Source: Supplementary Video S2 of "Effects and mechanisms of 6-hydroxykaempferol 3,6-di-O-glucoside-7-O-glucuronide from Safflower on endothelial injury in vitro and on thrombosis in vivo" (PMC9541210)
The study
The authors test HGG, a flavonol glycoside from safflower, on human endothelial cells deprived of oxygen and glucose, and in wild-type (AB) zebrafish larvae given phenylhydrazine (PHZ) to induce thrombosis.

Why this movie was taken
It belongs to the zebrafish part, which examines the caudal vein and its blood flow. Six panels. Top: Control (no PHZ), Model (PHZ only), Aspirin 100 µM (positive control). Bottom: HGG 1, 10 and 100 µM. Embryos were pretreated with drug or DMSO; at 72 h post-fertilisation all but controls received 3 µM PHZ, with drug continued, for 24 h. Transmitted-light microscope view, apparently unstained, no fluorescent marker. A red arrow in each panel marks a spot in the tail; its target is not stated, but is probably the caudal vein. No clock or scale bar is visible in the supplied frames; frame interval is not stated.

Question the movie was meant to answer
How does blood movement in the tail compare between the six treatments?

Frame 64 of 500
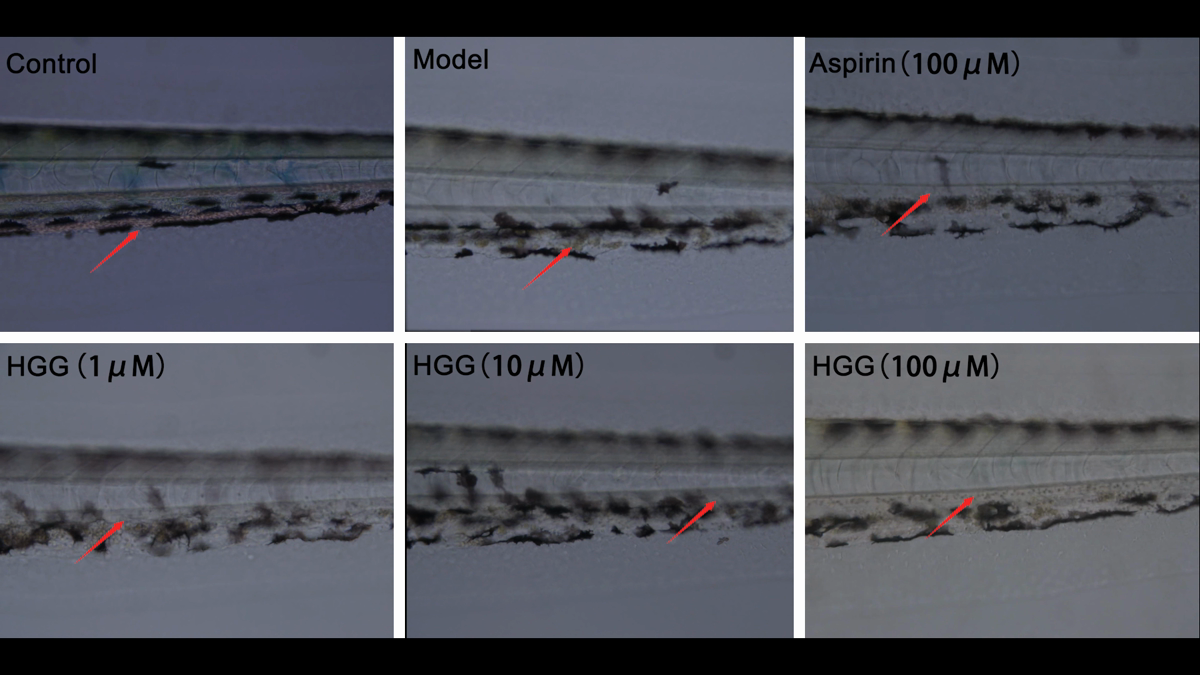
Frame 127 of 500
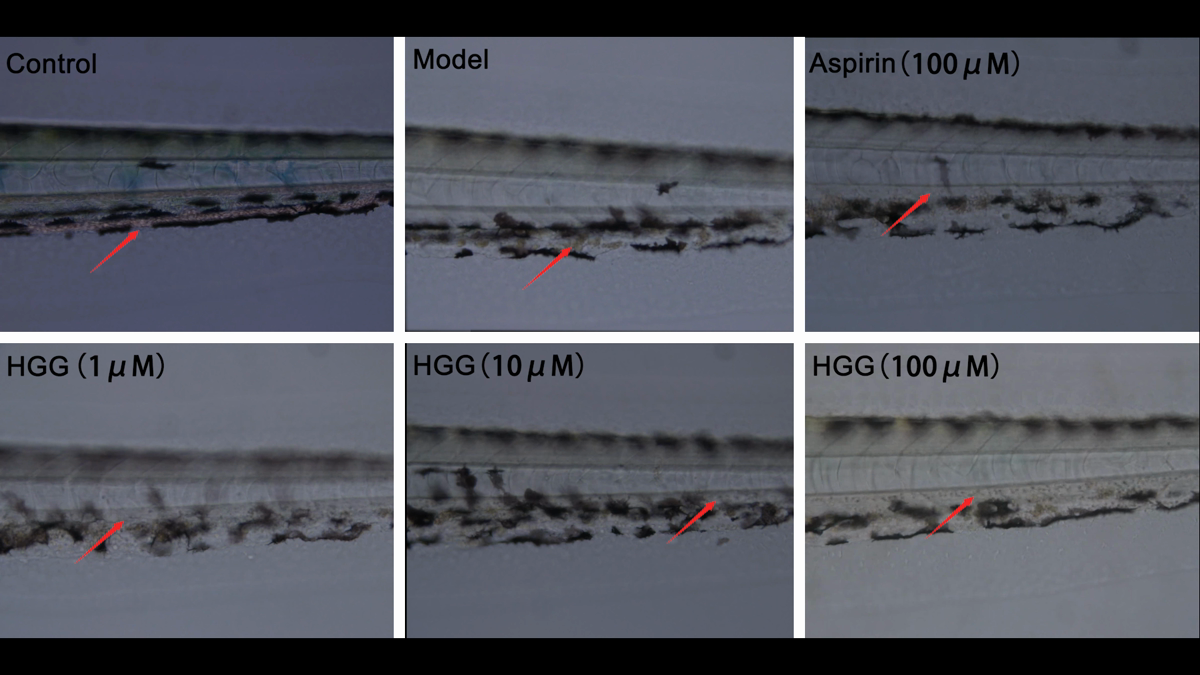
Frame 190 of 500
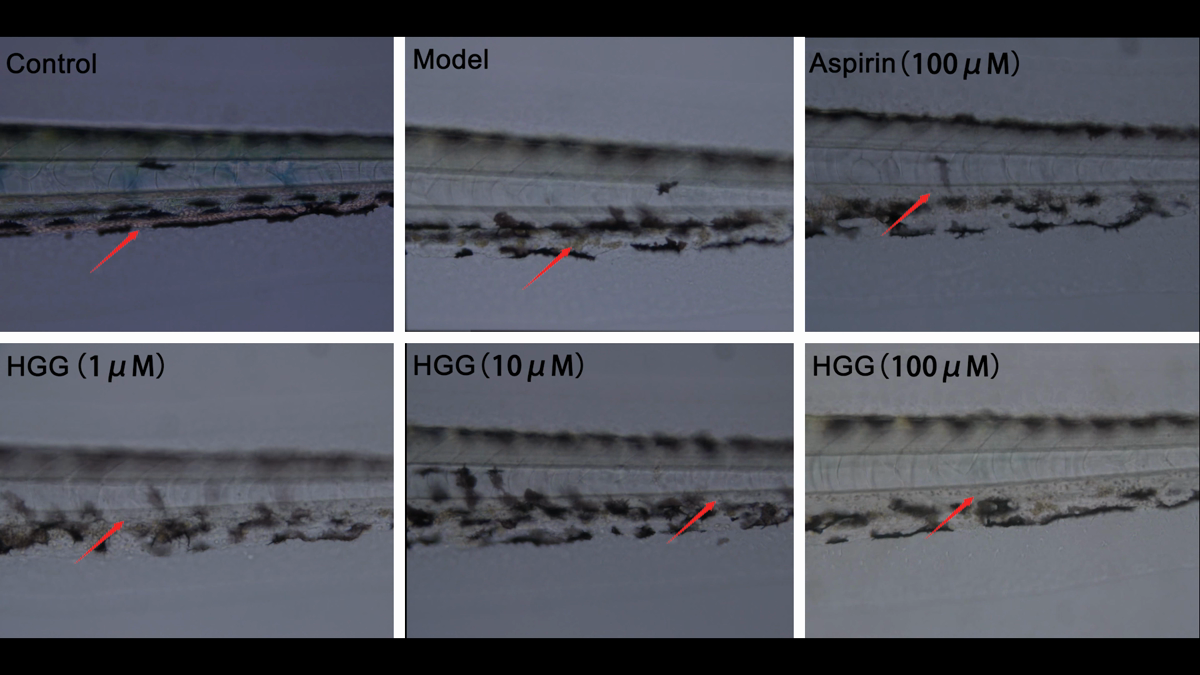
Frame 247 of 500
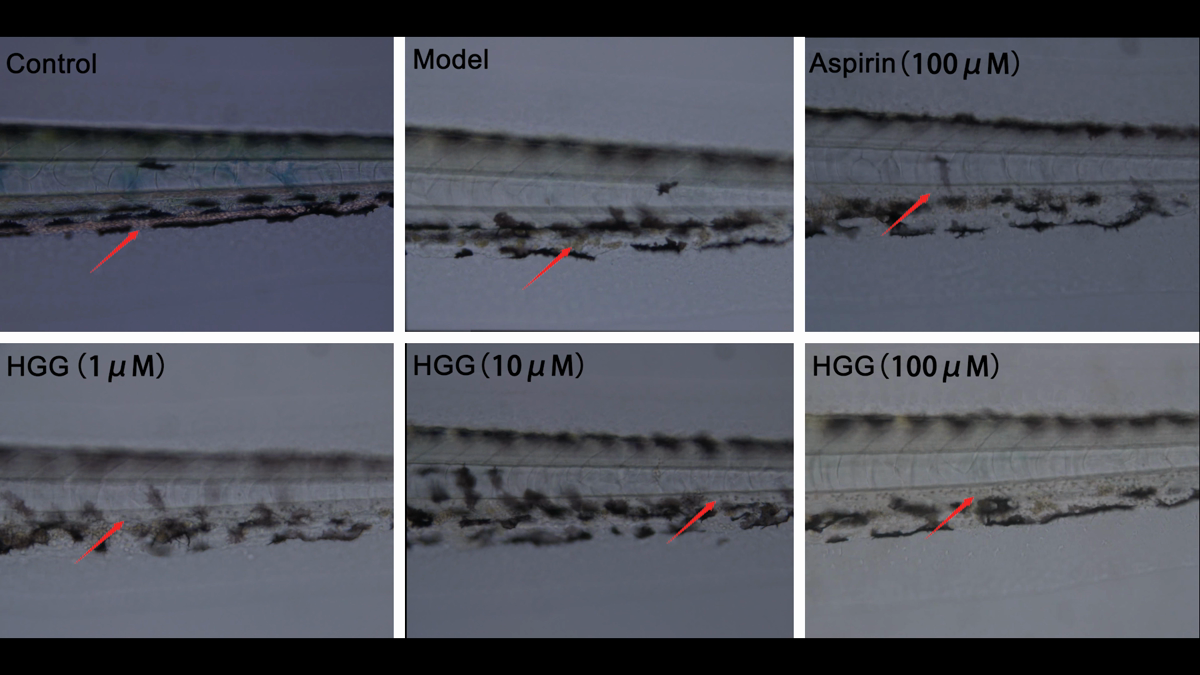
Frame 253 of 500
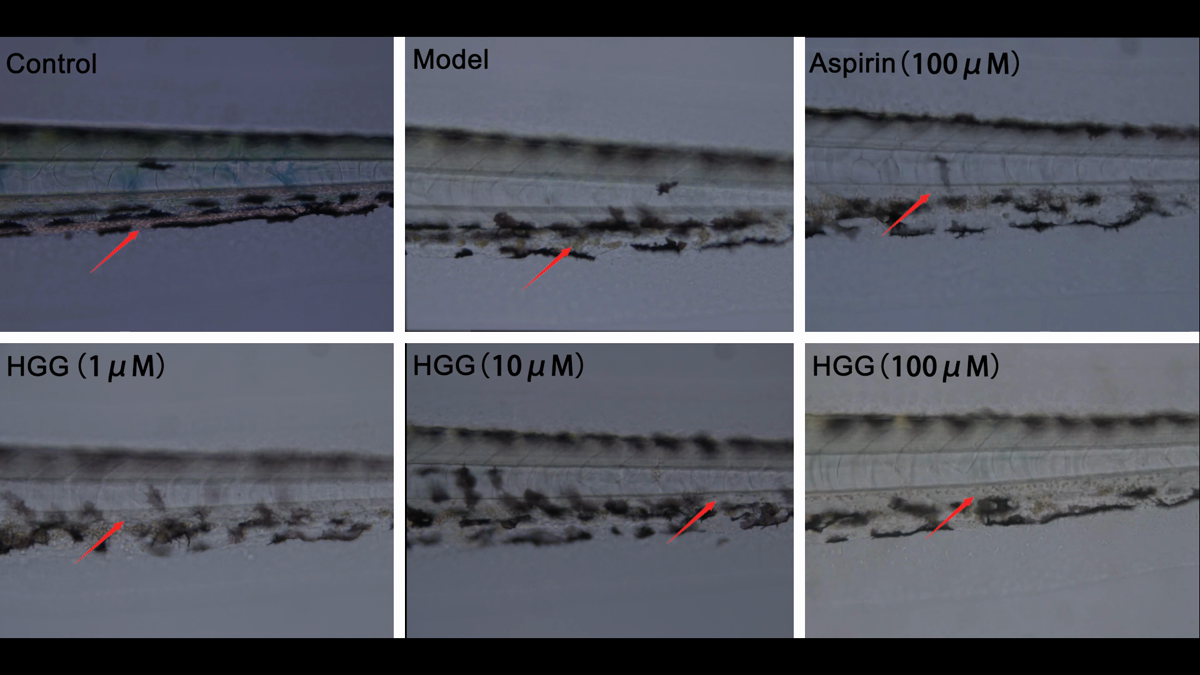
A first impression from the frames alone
Flow is missing from every vessel position in the PHZ-only tail, not just at an arrowed vein clot. No moving cell is detected in the artery position, the intersegmental spaces or the ventral tissue, and the control's haemoglobin-tinted band is absent. A clot limited to the arrowed vein might leave cells stacked upstream or diverted through side channels, but neither is seen. Severe red-cell loss, an upstream block or shunt, or weak cardiac output could each produce this. The movie alone therefore does not support a purely local caudal-vein thrombosis.

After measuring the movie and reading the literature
No moving blood seen in one PHZ-only tail
In the one filmed larva given only the thrombosis-inducing chemical, no moving blood cell can be detected in the tail artery, side vessels or vein; images of other stained larvae suggest, but do not prove, that red cells were trapped in the tail.

A zebrafish tail is close to a serial loop: blood runs out along the artery under the notochord, crosses through segmental vessels and the tail bend, and returns in the ventral vein. Arterial blood moves in 5 of 5 control or drug-treated tails. In the 1 PHZ-only tail none is detected. Its artery variation is 0.74 grey levels against 3.06-5.77 elsewhere; its ventral residual stays at 0.43-0.49 where the others peak at 0.84-3.18; and no intersegmental signal recurs across heights, as it does in all five others. Artificial sparse cells of one grey level were recovered in 6 of 6 artery and 30 of 30 ventral trials, narrowly in some ventral ones. The limits matter: that streak score does not distinguish real dense flow from none, and ventral flow at a tenth of a drug panel's signal would hardly register. The clip is live and sharp.

Two supporting statements fail as evidence. Loss of red tint is not specific: the four PHZ larvae with flow have lost it too. 'No stacked cells' is not established: still yellow-brown material lies at the arrow, though it may be pigment.

Cause is untested. The paper's stained PHZ-only tail, from another larva, shows a long red-cell pool in the caudal vein and a thin stained line dorsal to it, with little stain nearer the trunk; hearts are depleted. The PHZ-only heart in Video1, possibly another larva, beats at the control frequency; its modulation is half of control but no lower than aspirin. The likeliest reading, about even odds, is trapping along the tail with the loop stopped. Against it, no plug or packed column is seen in the movie. Haemolytic emptying with plasma still moving is the main rival. So the first reader was right that the movie alone cannot establish a local vein clot; but a vein clot that stops the whole loop also remains compatible.

The paper reports vein accumulation and plots caudal-vein flow as slowed to roughly 60% of control, not abolished (read by eye), and the passages read do not mention the artery. The nearest study describes slow, discontinuous vein flow and depleted hearts after PHZ, and another proposes clot-impeded return. What is left as new is one more severe larva with the artery and segmental vessels included. That is a caution about heart-staining scores, not a new phenomenon.

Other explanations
1. Severe red-cell loss by haemolysis, plasma perhaps flowing: about 25%. For: PHZ is haemolytic; the tint is lost in all 5 PHZ panels; no packed column seen. Against: strong tail staining in Fig. 8D Model; 4 of 4 drug-treated PHZ tails still carry moving cells, though drugs might protect red cells. Needs a plasma tracer; not testable here.
2. Weak cardiac output, or a dying or atypical larva: about 12%. For: heart modulation half of control; Fig. 8F mean is not zero. Against: rhythmic beat at the control frequency, modulation no lower than Aspirin. Stroke volume not measured; the larva may differ.
3. Upstream block or shunt: about 8%. No direct evidence; trunk flow not filmed.
4. Artefact or missed cells: about 5%. Against: the clip is live (median frame difference 0.31, 9% near-duplicates, similar to the other panels), sharp, blurrier HGG1 shows flow, and spike-ins are recovered. Cells out of focus, behind melanophores, or of very low contrast remain possible.
A local vein clot with normal visible arterial flow does not fit this one larva in this field. A vein clot that stops the whole loop does.

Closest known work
NEAREST: PMC7164150 (opened): PHZ 1.5 µM, 4 dpf larvae; caudal-vein flow discontinuous and slow, heart blood reduced, red cells aggregated in the caudal vein. Same model and direction. Left as new: only that one larva at 3 µM shows no detectable flow in artery and intersegmental vessels as well.
PMC12298986 (opened): PHZ dose-dependent caudal-vein aggregation; says a clot impedes venous return and lowers heart red cells. Same explanation, no artery measurement.
PMC8594921 (opened): smarca5-mutant red cells clump in the caudal vein plexus; cites Zhu 2016 for PHZ (Zhu not opened).
PMC3197495 (opened): beta-lapachone, erythrocyte death, few or no circulating erythrocytes, later no circulation. Closest to rival 1; different chemical.
PMC6599434 (opened): PHZ embryo toxicity, haemolysis background. PMC9505896 (opened): PHZ lowers heart red cells. PMC10198549, PMC10893483 and PMC9313999, all opened, use other inducers.

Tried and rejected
Ventral bright edges in the first motion map rejected as flow: mostly shared shaking. First streak detector rejected: dominated by slow shared jitter and clipping (Model 12.2). Cleaned streak score kept only for sparse cells because it does not separate real dense flow from none. Direction asymmetry rejected as decisive: HGG10 flows but scores near zero. Static artery texture could not tell packed cells from pigment: Model 3.9 lies within the others' 2.7-9.9. Tint rejected as evidence of absent cells. A single-band intersegmental count gave the Model one peak; the four-band repeat showed no recurring column.

